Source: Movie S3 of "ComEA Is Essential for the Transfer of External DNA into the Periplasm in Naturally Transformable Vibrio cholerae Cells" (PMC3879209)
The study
Vibrio cholerae can become naturally competent, that is, able to take up free DNA from its surroundings. The authors examine what ComEA, a protein with a predicted export signal sequence and a DNA-binding-type motif, does in this process, using fluorescent fusions, mutants, modelling and DNA-binding assays.

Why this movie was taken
It follows ComEA over time in live bacteria after DNA is supplied. The bacteria carry comEA-mCherry on the chromosome in place of comEA and were induced for competence with arabinose. External DNA was added, and cells were mounted on an agarose pad and imaged immediately by wide-field fluorescence. Only the red channel is shown: red reports ComEA-mCherry. The DNA is not visible in this channel, and its type is not stated for this movie. Single panel; one frame every 2 min, 12 frames; the printed clock (min:s) runs from 00:00 to 22:00. No scale is given for the movie.

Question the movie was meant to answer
Does the distribution of ComEA-mCherry in the cell change over time in the presence of external DNA, and if so, where and how?

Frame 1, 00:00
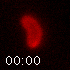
A single comma-shaped *Vibrio cholerae* cell, induced for competence, is carrying ComEA-mCherry as its only ComEA. In competent Gram-negative bacteria, a retractile type IV pilus is thought to draw double-stranded DNA through the outer-membrane secretin PilQ into the periplasm, and ComEC then passes a single strand across the inner membrane. ComEA's export signal and DNA-binding-type motif suggest that it works between these steps, binding DNA in the periplasm, where it might hold incoming DNA and prevent it from slipping back out. mCherry, unlike ordinary GFP, can fluoresce after export to the periplasm, so the fusion can report ComEA there. The movie asks whether ComEA redistributes once DNA is available.

At this point ComEA is spread around the whole cell, as expected for a mobile pool not yet gathered at one site. The signal runs from pole to pole, slightly stronger along the convex side and clearly stronger at one pole. Wide-field blur fills in a thin periplasmic shell, so this frame alone cannot exclude cytoplasmic protein. The polar excess may be extra periplasmic volume at the cap or an early response, since DNA was added before imaging began; the unseen DNA leaves both open.

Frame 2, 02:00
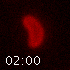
ComEA remains dispersed around the whole cell two minutes on, with no sign yet that it is gathering at a site of DNA entry. The ComEA-mCherry excess at the one pole has faded to a faint remnant, and the signal is now nearly even from pole to pole. If that drop is real, the polar excess was a loose, exchangeable enrichment rather than ComEA held firmly on DNA. Proteins that diffuse freely in the periplasm can cross a bacterium within seconds, so two minutes is ample time for such a patch to disperse. A small focus change or bleaching could also soften it, and one interval cannot separate these.

The even spread does not show that DNA is absent: uptake may not have begun in this cell, or too little DNA may have entered to draw a visible share of the ComEA pool.

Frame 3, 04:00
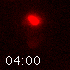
ComEA has collapsed from an even pool into one intense focus beside a pole, probably because DNA has entered the periplasm there and is capturing it. Within one two-minute interval, ComEA-mCherry has nearly emptied from the rest of the cell, leaving only a faint trace toward the far pole. Gain at one site with loss elsewhere points to redistribution of existing protein; new synthesis would not drain the cell body, and mCherry matures too slowly to explain the jump. Freely diffusing ComEA would need no directed transport: it need only meet DNA and stick. Such thorough depletion also argues against a large, separate cytoplasmic pool.

The focus lies at the end opposite the earlier polar excess, so that excess was not its precursor. The elongated focus may reflect a mass of DNA with bound ComEA, but its core is saturated, hiding its true shape and content. With DNA unseen, ComEA aggregation for another reason remains possible.

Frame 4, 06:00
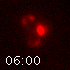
ComEA stays concentrated in one focus, but the focus has moved from beside the pole to the convex flank near mid-cell, roughly a third of the cell length in two minutes. ComEA with any bound DNA is therefore probably mobile within the periplasm rather than fixed at an uptake pore; this weakens my earlier reading that the first focus marked the entry site. Rolling about the long axis would not shift it lengthwise, though dispersal and regathering between frames remains possible.

Some ComEA-mCherry has reappeared outside the focus, as faint patches at the pole it left and along the edges of the opposite end. These patches follow the cell margin around a dimmer interior, which fits a periplasmic protein better than a cytoplasmic one. The saturated core is smaller, so ComEA may have been released, or the complex may have compacted. Saturation hides the amounts, and neither DNA import nor degradation can be inferred.

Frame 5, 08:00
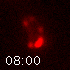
The main ComEA assembly has changed place again: within two minutes it has gone from the convex flank near mid-cell to the shoulder of a pole, again covering roughly a third of the cell's length. This second relocation strengthens the case against ComEA being tethered to one uptake pore, but it need not mean that a single complex travelled. A faint ComEA-mCherry patch already sat at this shoulder at 06:00, and a patch remains where the focus was at mid-flank, so ComEA could instead have let go at one site and gathered on DNA already present at the other. The focus now stretches along the curved cell edge, as expected if a flexible ComEA–DNA complex were spreading within the thin periplasm.

A weaker patch has brightened across the same pole, perhaps a smaller piece or strand of DNA holding ComEA, or protein shed from the main focus. At the opposite end, one of the two earlier patches has faded and the other has strengthened slightly, so these lesser accumulations also change within minutes. The saturated area has hardly shrunk, so nothing supports steady ComEA release or DNA loss, though saturation hides the true amount.

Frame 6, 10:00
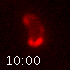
ComEA is spreading out from its main focus around the polar cap, probably because the ComEA–DNA complex is loosening along the periplasm or because ComEA is exchanging onto DNA nearby. The focus stays at the same shoulder, after two long moves, but its saturated area has shrunk. The patch across the pole has brightened, and a continuous band of ComEA-mCherry now joins the two. This crescent hugs the envelope around a darker interior, strengthening the case for periplasmic protein. The joining band makes two wholly separate DNA pieces less necessary as an explanation, though they could have met.

Some ComEA has probably also returned to the mobile pool: the cell body is slightly brighter, the mid-flank spot has blended into a faint rim, and the patch at the opposite end has broadened. Slight defocus could widen these signals, but would not readily brighten the second polar patch. The smaller core alone does not show DNA leaving the periplasm.

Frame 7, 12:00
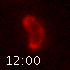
ComEA has left its dense assembly and returned largely to a mobile pool around the cell, so what held it together has loosened, moved on or been lost. The saturated focus at the polar shoulder has vanished within two minutes, while ComEA-mCherry has risen along both flanks and the opposite pole. That reciprocal change means release and redistribution; bleaching or defocus would not brighten the rest of the cell. The rim remains clearly brighter than the interior, again fitting periplasmic protein.

ComEC passing the DNA into the cytoplasm could free ComEA, but it is not required for such a release: in the companion movie of a cell lacking ComEC, ComEA clusters also disperse within a few minutes. The DNA could equally have been degraded, slipped out or spread thinly through the periplasm. A modest excess at the same pole's tip may mark residual DNA with bound ComEA, or protein still dispersing; smaller excesses persist at the opposite pole and mid-flank. Clustering is thus reversible within minutes, and the loosening I inferred at 10:00 was probably the start of this release.

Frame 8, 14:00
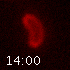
ComEA continues to even out around the periplasm, so little DNA capable of holding a visible share of it seems to remain gathered in one place. The excess at the pole's tip has faded until the two poles match, each only slightly brighter than the mid-body, and the patch on the convex flank has evened out. The overall ComEA-mCherry signal has not fallen since 12:00, so this is redistribution rather than bleaching. The cell is not quite back to its state at 02:00: its total signal is about a sixth lower, and its margin is still brighter than its interior, which was filled then. A different focal plane, or ComEA still spread thinly on DNA around the envelope, could explain that rim.

The fading favours protein still dispersing at 12:00 over a stable DNA remnant at that tip. The near-complete return to an even pool also weakens the aggregation alternative I raised at 04:00, since misfolded clumps rarely dissolve this cleanly; reversible binding to DNA fits better. The released ComEA could presumably bind new DNA. Whether the earlier DNA entered the cytoplasm, was degraded or thinned out remains unknown.

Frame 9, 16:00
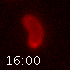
ComEA has become slightly uneven again, with a modest excess at one pole, but too little to show that DNA is holding it there. ComEA-mCherry has brightened at the tip that matched its opposite at 14:00, with a weaker extension around the adjoining curve, while the opposite pole has dimmed by roughly a tenth to a fifth. Unlike the collapse at 04:00, this leaves the cell body well filled, so only a small share of ComEA is involved.

A small piece of DNA, newly arrived or left over, could hold that share. However, the interior now looks more filled and the rim less distinct, as a small change of focus or tilt could produce, and tilt could also brighten one pole while dimming the other. The excess is similar in size to the one at 00:00, which faded without becoming a focus. The cell body is slightly brighter than at 14:00, so bleaching is not steadily draining the signal. This one interval therefore cannot establish a second round of uptake.

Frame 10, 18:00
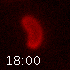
ComEA has slipped back into its mobile pool, so the small polar gathering at 16:00 did not build into a new focus. The bright spot of ComEA-mCherry at the pole tip has flattened into a weak, broad excess across the cap and the adjoining convex curve, while the opposite pole has recovered slightly and the rest of the cell stays filled.

That makes a stable, ComEA-rich DNA complex at this tip unlikely. A small piece of DNA that held ComEA briefly, or a fluctuation in the mobile protein made sharper by focus, would fit as well. The remaining cap excess could be weakly held protein or simply more periplasm at the curved end.

ComEA seems to have been released rather than used up: the whole-cell signal is about a tenth higher than at 14:00 and close to that at 02:00, so most of the pool is presumably available to bind new DNA. Some of this slow gain could be newly made or newly matured ComEA-mCherry rather than returned protein, and focus may contribute. The even spread still does not say where the earlier DNA went.

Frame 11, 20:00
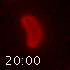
ComEA remains a mobile pool around the whole envelope, with no new focus forming. The weak excess of ComEA-mCherry at the cap and adjoining convex curve has eased further, while the opposite pole has become slightly brighter along its edge, so the two ends now nearly match. Extra periplasm at a curved end would not fade in two minutes, so the 18:00 excess was more probably loosely held protein, although a slight tilt or focus change could also even out the poles.

The cell margin again stands out faintly from a dimmer interior, most clearly around the pole opposite that cap. This suggests that the filled look at 16:00 came from focus rather than from ComEA entering the cytoplasm.

ComEA has now stayed mostly dispersed since 12:00. Any DNA still in the periplasm is therefore probably too little, or too thinly spread, to gather a visible share of it, but the fate of the earlier DNA is still unknown.

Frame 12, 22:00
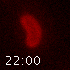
ComEA did not visibly redistribute over these last two minutes: it remains a mobile pool from pole to pole, with no focus, so no concentrated mass of DNA is holding a visible share of it. ComEA-mCherry is about 5% dimmer overall, and both ends have dimmed slightly more than the middle, changes no larger than bleaching or focus could cause. The dimmer interior seen at 20:00 has largely filled in, so that faint rim was weak evidence for location; the periplasmic reading rests mainly on the envelope-hugging crescent at 10:00 and the clear rim at 12:00.

Over the whole movie, ComEA went from dispersed to one dense focus by 04:00, changed place and spread along the cell edge, was largely dispersed by 12:00 and nearly even by 14:00. This fits reversible capture by DNA in the periplasm, with the slight polar changes since then probably minor fluctuations. One cell, without visible DNA or a no-DNA control, cannot prove that DNA caused the focus or show where the DNA went.

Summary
In competent *V. cholerae*, a type IV pilus is thought to draw double-stranded DNA into the periplasm, and ComEC then passes one strand into the cytoplasm. ComEA probably binds the DNA between these steps and keeps it from slipping back out. In this cell, ComEA-mCherry began as a mobile pool spread from pole to pole (00:00–02:00), with a brief excess at one pole. By 04:00 nearly all of it had gathered into one focus beside the other pole. The main focus then lay on the convex flank (06:00) and at the shoulder of the pole that had been enriched at first (08:00). By 10:00 ComEA lined that cap as a crescent, and by 12:00 it had largely returned to the cell margin. It was nearly even by 14:00 and stayed so to 22:00, apart from a weak polar excess at 16:00–18:00. This fits reversible capture by periplasmic DNA, but the DNA was unseen and its fate is unknown.

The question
Yes, the distribution changes over time. ComEA goes from dispersed (00:00–02:00) to one dense focus (04:00), which relocates from near one pole to mid-flank and then to the other pole's shoulder (06:00–08:00). It spreads along that cap (10:00), then disperses (12:00–14:00). The draining of the cell body as the focus forms, and its refilling by 12:00, show redistribution of existing protein; the slow rise of about a tenth from 14:00 to 18:00 may include new protein. The movie answers clearly whether ComEA redistributes, but only partly where: the dark interior at 10:00 and 12:00 supports the periplasm, within the limits of wide-field blur. It cannot show that DNA is the cause, since it follows one cell without visible DNA or a no-DNA control. In gonococci, the related ComE-mCherry moves from an even ring to foci on imported, labelled DNA (PMC3999279), which supports that reading.

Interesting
First, the main focus shifted by about two thirds of the cell's length between 04:00 and 08:00. A ComEA–DNA complex may drift in the periplasm after entry, untethered from its pore. Alternatively, ComEA may pass between several DNA-holding sites: faint patches stayed behind at old sites, and one lay at the pole's shoulder before the focus appeared there. The companion movie at 3-second intervals shows a focus appearing between two frames, so much could happen within two minutes. Fast imaging of labelled DNA together with ComEA and a PilQ marker would separate these.

Second, the dense focus was lost within two minutes (10:00–12:00), after about eight minutes. ComEC moving the DNA inward might free ComEA, but it cannot be the only route: in the companion movie of a cell lacking ComEC, clusters seen at 04:00 had largely dispersed by 08:00–10:00. Degradation, thin spreading of DNA or unbinding remain. A periplasmic nuclease mutant and labelled DNA would test these; many cells would be needed to see whether ComEC alters how long foci last.

Third, the same pole was enriched at 00:00, 08:00–12:00 and 16:00–18:00. It might favour DNA entry or retention, but with one cell and small changes at 00:00 and 16:00–18:00, which focus or tilt could produce, my confidence is low. Many cells with a marked flagellar pole, with and without DNA, would tell.

